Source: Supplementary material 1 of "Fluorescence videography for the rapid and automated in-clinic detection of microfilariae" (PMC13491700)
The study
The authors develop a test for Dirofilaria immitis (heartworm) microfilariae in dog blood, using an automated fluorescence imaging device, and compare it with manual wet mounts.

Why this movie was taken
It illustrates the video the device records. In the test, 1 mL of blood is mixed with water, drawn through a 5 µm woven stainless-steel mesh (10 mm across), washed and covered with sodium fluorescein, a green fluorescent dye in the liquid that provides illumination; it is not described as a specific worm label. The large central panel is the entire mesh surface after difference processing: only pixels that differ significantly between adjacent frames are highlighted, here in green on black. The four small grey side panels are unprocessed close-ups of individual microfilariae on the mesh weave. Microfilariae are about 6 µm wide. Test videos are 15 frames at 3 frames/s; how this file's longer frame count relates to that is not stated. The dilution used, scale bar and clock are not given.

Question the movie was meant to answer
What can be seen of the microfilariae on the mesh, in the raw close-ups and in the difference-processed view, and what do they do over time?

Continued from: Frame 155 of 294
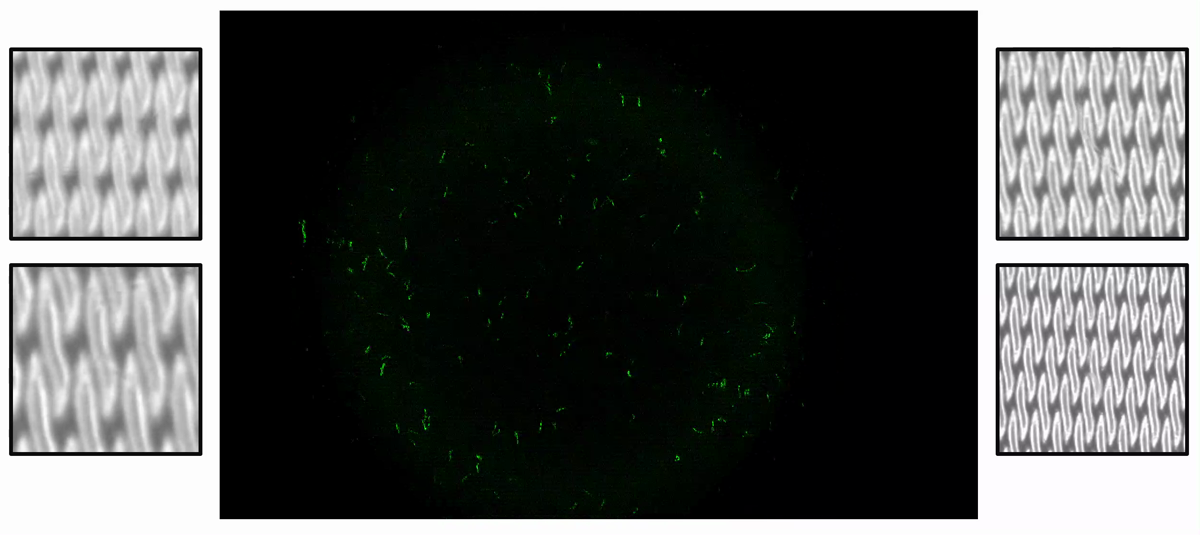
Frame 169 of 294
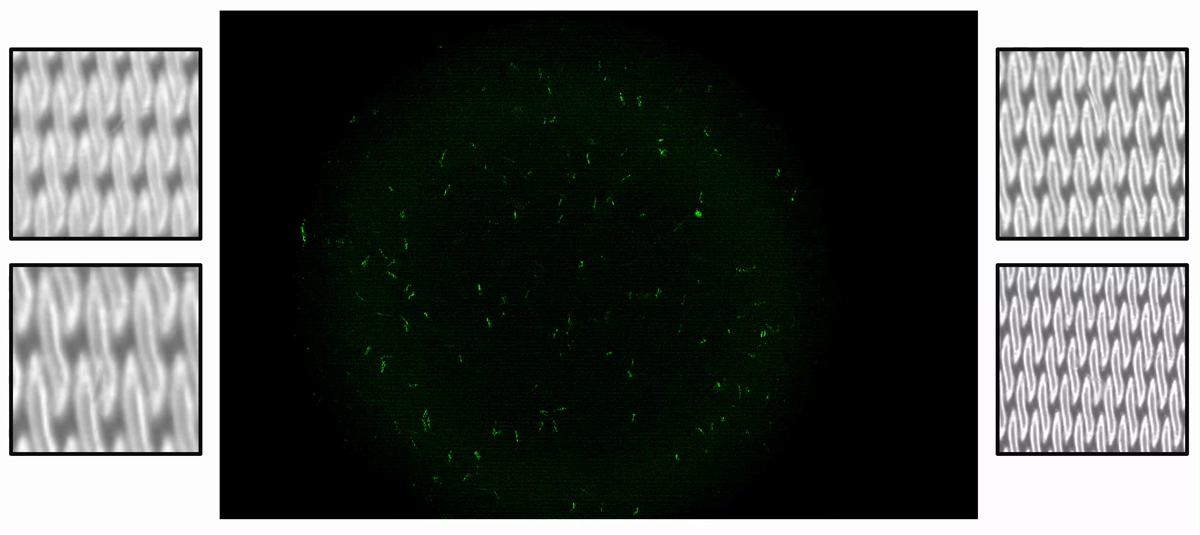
The microfilariae keep flexing in place, but what looks like renewed activity is the same movement shown again. Right of centre in the upper mesh, one body stretch is faint at frames 155–162, bright at 164, faint at 167 and round and bright at 169, as if coiling tightly in jerks. The same course ran at 91–97, when the lower right cluster also faded to small pieces and the background glow fell, as both do here.

The upper left worm brings a dark piece back beside the upper row by 169, and the lower left worm's exposed stretch goes from the gap at 164 to the wires below by 167–169, both much as by frame 82. The lower right worm slides on down the weave toward its fourth row of gaps.

The whole-mesh view repeats about every 72 frames, three of the close-ups every 89, and the lower right one every 96. Each panel therefore holds only about 30 to 40 different images, and the clip cannot show that worms resist tiring. The bending within each cycle, mostly in place, still stands.

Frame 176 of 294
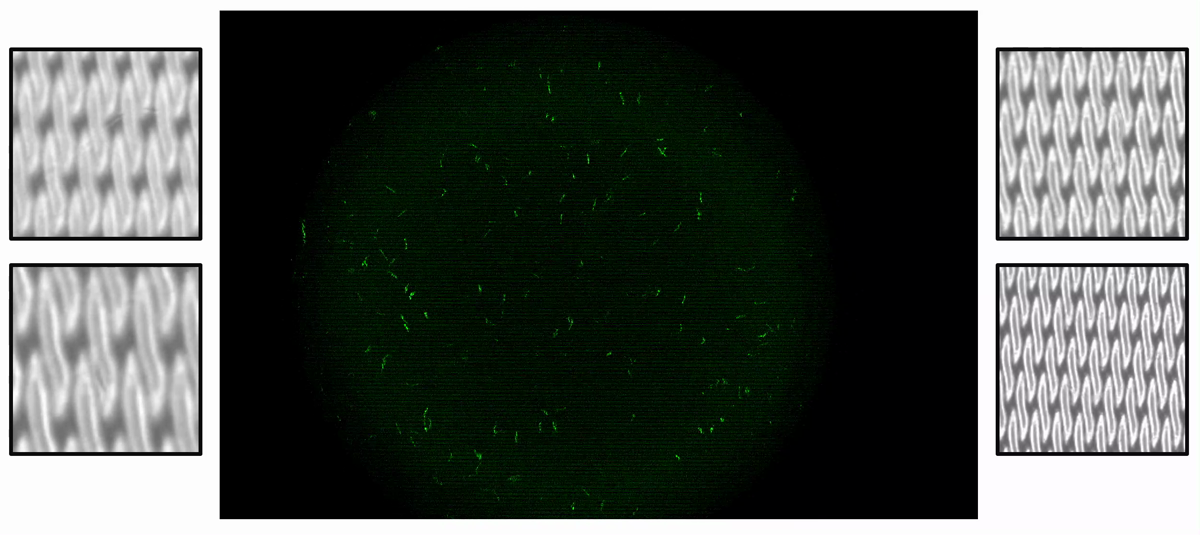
The microfilariae keep bending in place, and a body stretch can go from tight flexure through a lull to wider swinging. Right of centre in the upper mesh, the round mark at frame 169 is lost at 170–171, returns as small paired marks at 173–174, and becomes an upright stroke below its neighbour by 176. The body stretch probably paused or went behind a wire, then uncoiled. The same sequence ran at 25–33 and 97–106, so this is the repeat rather than a new bout. Images are held for two or three frames; if each is one recording at 3 frames/s, the change took about a second.

The left-rim mark almost vanishes at 170 and returns by 173 while the glow stays high, then outlasts its fall. It therefore does not simply track the glow.

The upper left worm now exposes fine oblique pieces at the upper row, other stretches of its flexing body.

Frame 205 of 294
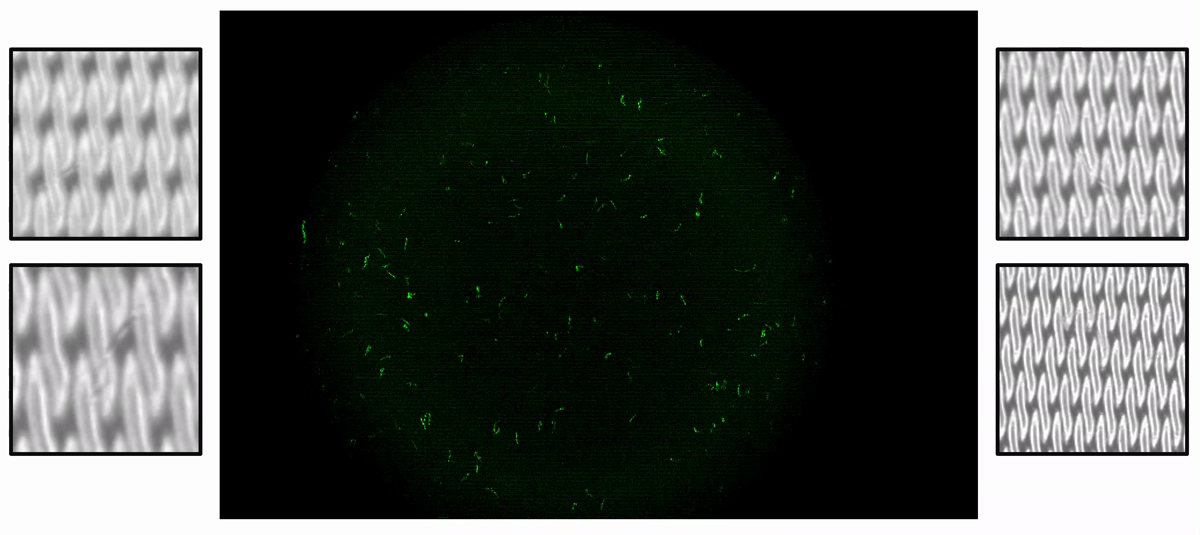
The microfilariae keep bending in place, passing different stretches of body over and behind the same wires. The lower left worm lays a dark oblique stretch across its gap by 200 and keeps it there at 205, with paler traces on the wires below, as it did at 22–28 and 111–116. The upper right worm shows a dark segment at 195 and pale oblique traces by 205.

The upper left worm keeps a dark piece at the upper row through frame 192 and shows one at the lower row from 193, but all three of these close-ups restart at 193, with the blocky damage seen before. That handover is a cut, not a body flexing between rows. The lower right worm likewise ends its slide across two rows and is back at the top from 188, and marks over the whole mesh jump together at 197. The round spot right of centre in the upper mesh, beneath its elongated neighbour at 205, follows its frame 133 form by 72.

The left-rim mark is broad and doubled at 185–187, absent at 188–189, and strong again from 190 while the glow is low, so it comes and goes without the glow.

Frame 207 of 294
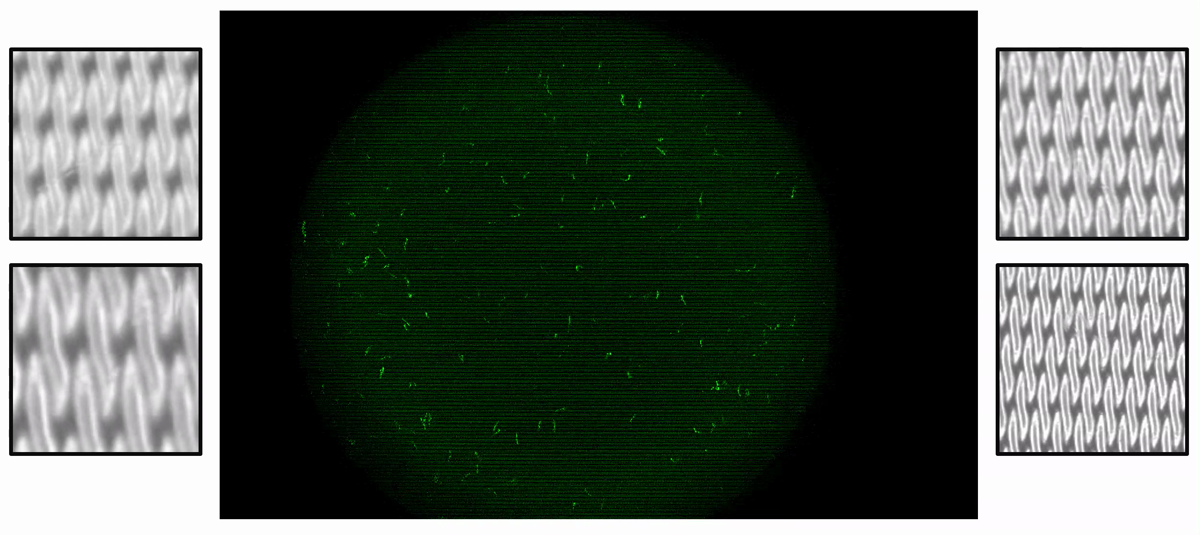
Individual microfilariae stop and start bending independently, all within a single image change, since frames 205 and 206 look the same. Right of centre in the upper mesh, the round spot shrinks to a faint trace while its elongated neighbour dims but persists. A compact mark left of centre almost vanishes too, yet below and right of the centre a faint one becomes brighter and more compact. The first two body stretches probably slowed or slipped behind wires as the third flexed harder. The background glow rises at the same step and many marks look weaker against it, so only the gain is clearly worm movement.

The lower left worm pulls its dark oblique stretch away from the gap, leaving faint traces on the wires, while the upper left worm stays beside the lower row. The spot's loss comes 72 frames after its loss by 135, as expected if the footage repeats.

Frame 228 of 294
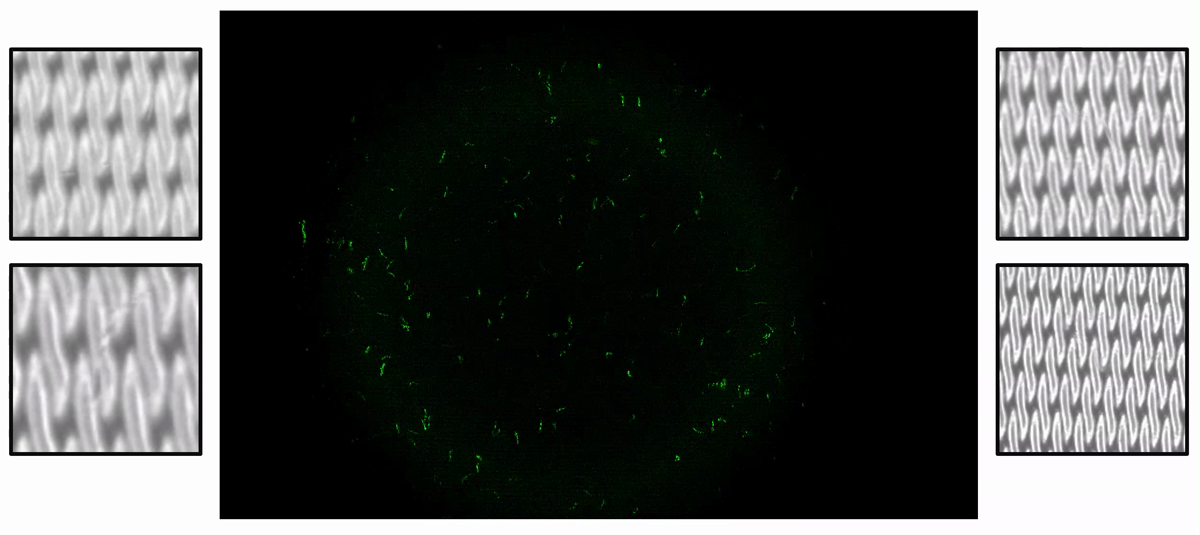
The microfilariae keep flexing in place, and one worm near the mesh centre shifts from a tight bend to a longer one and stays that way. Its compact mark at frames 207–211 opens into a slanting stroke by 214 and keeps that form, with some fading, through 228. A curled stretch of body has probably uncoiled and is now swinging over more of its length, although wires may simply hide less of it. The opening matches the one at 140–141, so it is a replay. Right of centre in the upper mesh, the spot below the elongated mark flares around 214, fades at 215–222 and flares again at 225–227, consistent with short bouts of bending.

The left-rim mark is strong at 211–216, gone at 217–219, weak at 220 and strong again at 225–228, the last despite low glow. Lighting alone does not explain it.

The upper left worm shows less dark body at the lower row by 228, while the lower left worm exposes pale oblique stretches across the gap and wires. The lower right worm, restarted at the top of its panel, has slid about a third of a body length down the weave again.

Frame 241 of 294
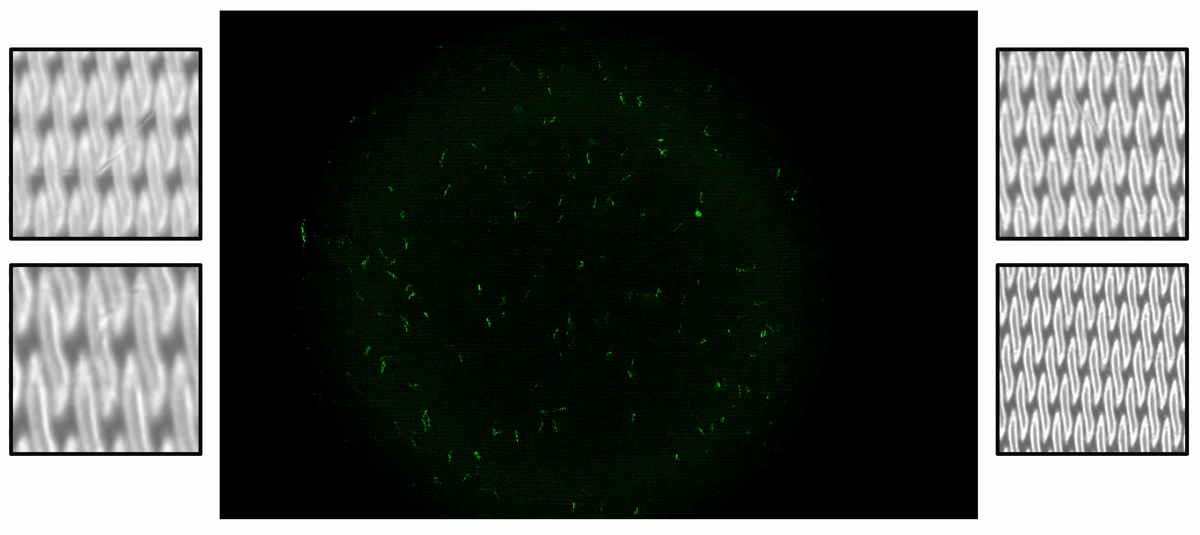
The microfilariae keep flexing in place, and the jerky bending of single body stretches shows best where a mark flares against quiet neighbours. Right of centre in the upper mesh, a stretch that is faint through frame 232 flares at 237, fades at 239 and becomes a round, bright spot at 241, while its elongated neighbour persists. That body part probably snaps into tight curls with lulls between. The lower right cluster meanwhile shrinks to small pieces. Both changes match frames 164–169, 72 frames earlier, so they are a replay.

The left-rim mark weakens as the glow peaks and is strong again at 241 when the glow falls, the reverse of what lighting alone would produce; it may still be the rim, rather than a worm, that moves.

The upper left worm brings out pale oblique stretches above the lower row by 237, with another piece lined up toward the upper row by 239–241, parts of the one body that spans both. The lower left worm's dark stretch at 232–235 gives way to pale traces on the wires.

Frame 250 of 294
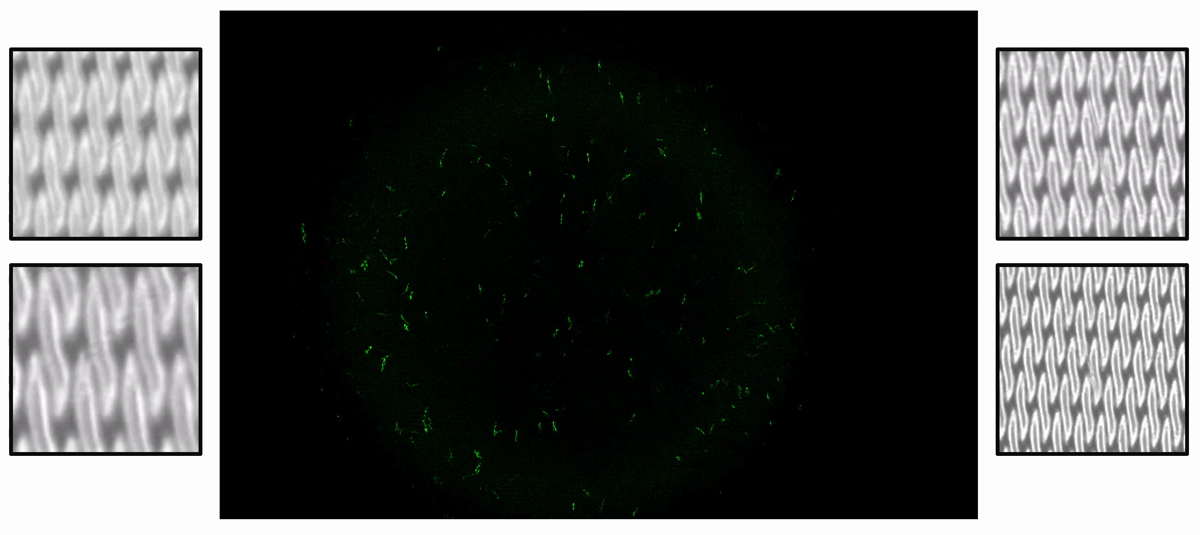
The microfilariae keep flexing in place, and the body stretch right of centre in the upper mesh runs from a tight curl through a lull to a wider swing. Its round mark at frame 241 is gone by 243–244, returns as small pieces below the elongated neighbour at 245–247, and forms an upright stroke by 250. The muscles on its two sides probably relaxed or paused, then bent a longer stretch, unless wires hid it during the lull. This is the fourth showing of one sequence, seen at 25–33, 97–106 and 169–176, not a fourth bout.

Below and right of the mesh centre, one worm's small mark becomes a horizontal, jointed one by 250, again as at 106. Other strokes look sharper there partly because the glow has fallen. The left-rim mark nearly vanishes at 242–244 but returns at 245 while the glow is still high, as before.

Both left close-up worms lose their pale oblique stretches by 243, matching 155. The upper left one stays nearly invisible, probably hidden among the wires rather than gone.

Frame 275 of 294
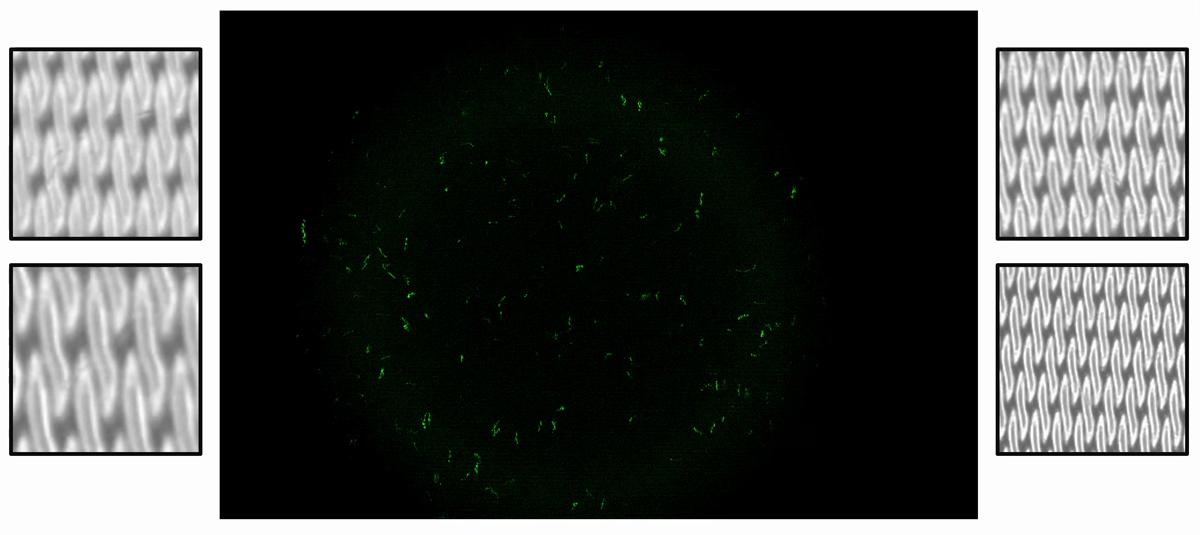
The microfilariae keep flexing in place, while the lower right worm goes on curling and sliding down its panel, reaching the fourth row of the weave by about frame 262 and holding near there at 275. The weave stays still, so the animal itself has moved, about one body length since its footage last restarted.

The mark along the left mesh rim shows its greatest extent. It is short and weak at frame 254, becomes a broad, double-stranded streak with a tail at 257–259, is absent at 260–262, and returns as a single wavy line from 263. Because the difference view shows both where something was and where it went, a double strand can record one sideways swing. But the streak runs about 0.7 mm, more than twice one worm, so two worms or the rim itself could equally have moved. The change matches frame 185. Marks across the mesh jump together at 271, where that view restarts.

The upper left worm, nearly hidden at 250–254, brings a dark piece back at the upper row by 263 and holds it while oblique pieces emerge beside the lower row by 275, showing both ends of one body threaded across the rows. The lower left worm shifts its traces from the gap at 254 to the lower wires by 258, then fades, probably swinging behind them.

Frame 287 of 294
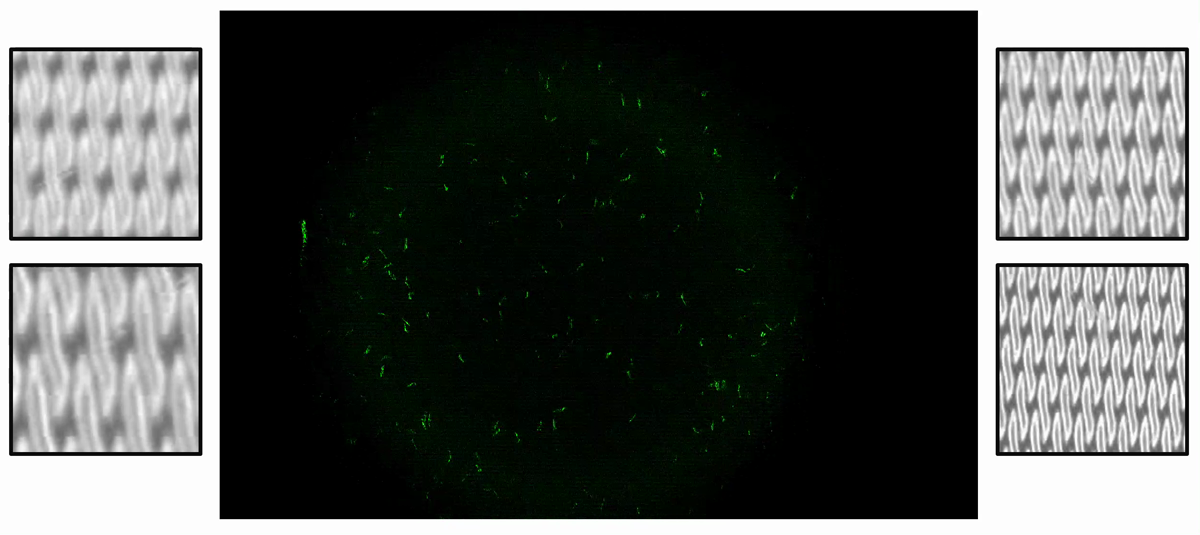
The microfilariae keep flexing in place, and the worm near the mesh centre again opens a tight bend. Its compact mark persists through frame 284, becomes a slanting stroke by 285 and is thinner at 287, probably as a curled stretch of body straightens. The same change ran at 140–143, so this is a replay rather than a new bout.

The left-rim mark is dimmer when the glow peaks at 281 but is broad and bright by 287 as the glow falls, again arguing against lighting alone.

Three of the close-ups restart at frame 281, with blocky damage to the picture. The upper left worm's dark piece therefore leaves the upper row and appears at the lower row in one step because of the cut, not because the body flexed. The lower left worm shows only blurred pale pieces at 281–283, then a short dark oblique stretch over the gap by 287. A second, separate oblique trace higher up may be another stretch of it or a neighbour. The lower right worm, near the bottom of its slide at 283, is back at the top by 286 for the same reason.

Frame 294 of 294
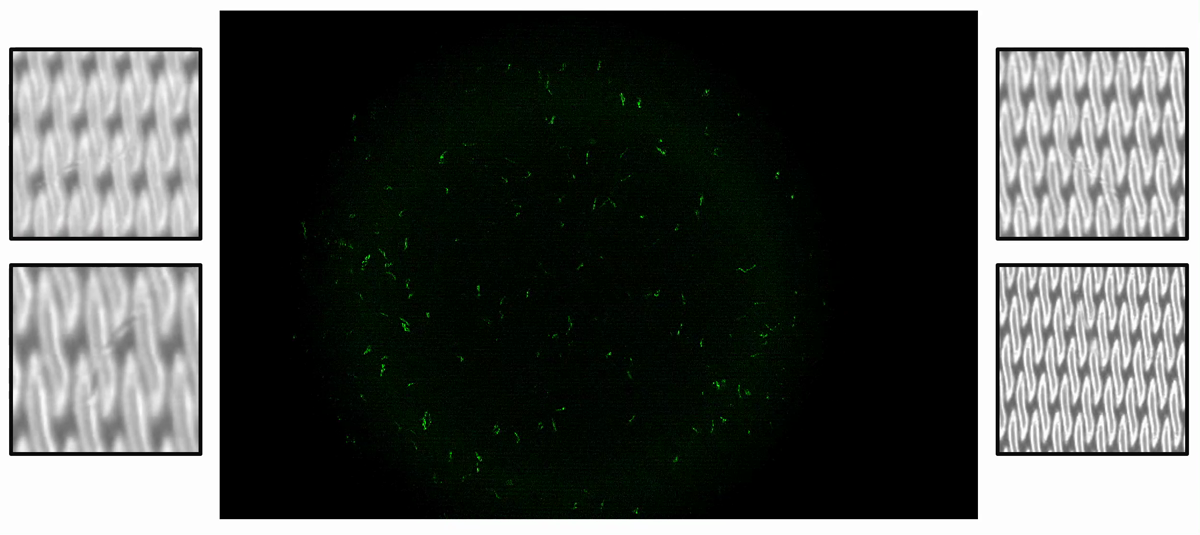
The microfilariae are still flexing in place as the clip ends, and the lower left worm gives one of its clearest views of a body moving among the wires. Its short dark piece over the gap lengthens into an oblique stretch by frame 291, as a pale piece appears on the wires below, and both stay to 294. The separate trace higher up has nearly gone by 289. This worm probably swung one stretch into view as another slipped away, although that trace could belong to a neighbour. The sequence matches 199–205, so it is a replay.

The left-rim mark stays broad through 289, is lost at 290–291 and returns thin and weak from 292; its source remains open. Toward the left side, several marks brighten while one in the upper right disappears, so worms still vary independently.

The lower right worm has begun its slide down the weave once more. It is the clearest animal to gain ground, about one body length in each run of its footage, whereas most marks on the whole mesh end a run close to where they began. The clip establishes uneven bending, mostly restrained, over one short recording per panel, not endurance.

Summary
Microfilariae bend by contracting body-wall muscle on one side and then the other against pressurised body contents, as known from other work. Here the mesh retains them, and the difference view reports the body stretches that shift between images. More than a hundred marks are active in each image, and within one 72-frame run most end within about half a worm's length of where they began, so most worms thrash without net travel. Individual postures change quickly. Right of centre in the upper mesh, a round mark at 97 fades by 99 and becomes an upright stroke by 106, probably a curl opening. Near the centre, a compact mark opens into a slanting stroke at 140–141. The close-up worms expose and hide body stretches among the wires, as in the lower left at 51–63. One worm does gain ground: in the lower right close-up it curls and slides across two rows of the weave, about one body length, between frames 1 and 91. The footage loops, about every 72 frames in the whole-mesh view, 89 in three close-ups and 96 in the lower right one. Jumps at 15, 104, 193 and 281 in the close-ups and at 53, 125, 197 and 271 across the mesh are restarts, not behaviour, and later "recoveries" are replays. The clip therefore cannot show endurance.

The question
The movie answers this partly. In the raw close-ups, microfilariae are faint, thin body pieces that can nearly vanish against the wires (upper left, frames 1, 155 and 250), and are clearest when a stretch crosses a gap (lower left, 291–294). The difference view makes moving worms far easier to find (frames 1, 82 and 155), but shows fragments of motion rather than whole bodies. Over time most flex in place, unevenly and independently (97–106, 140–143), and at least one slides across the mesh while bending (lower right, 92–187). The clip does not give a worm count, reveal motionless worms, prove that every mark is a worm, or show long-term behaviour, because the footage repeats.

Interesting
First, some worms seem to move in bouts. The mark right of centre in the upper mesh flares, fades and returns (91–106), which could reflect intermittent neuromuscular drive. My confidence is low to moderate, since wires can hide a body. Longer, unlooped recordings of single worms on a flat transparent surface would test it.

Second, worms on one mesh may differ in how freely they move. The upper left worm is a single body lying across two rows of gaps (a continuous curve around frame 45) that mainly swings and shifts locally, whereas the lower right worm moves a whole body length over a weave that stays still. I am confident of the displacement, but not of its cause: it could crawl by pushing on the wires or be carried by slow fluid. Dead worms on the same mesh, and tracks of many live ones, would separate these.

Third, the mark along the left mesh rim varies strongly (257–275) and does not follow the glow, yet at up to about 0.7 mm it is more than twice one worm's length. It may be two or more worms or movement of the rim. My confidence in any one source is low. Raw close-ups there, with an empty mesh as control, would decide.

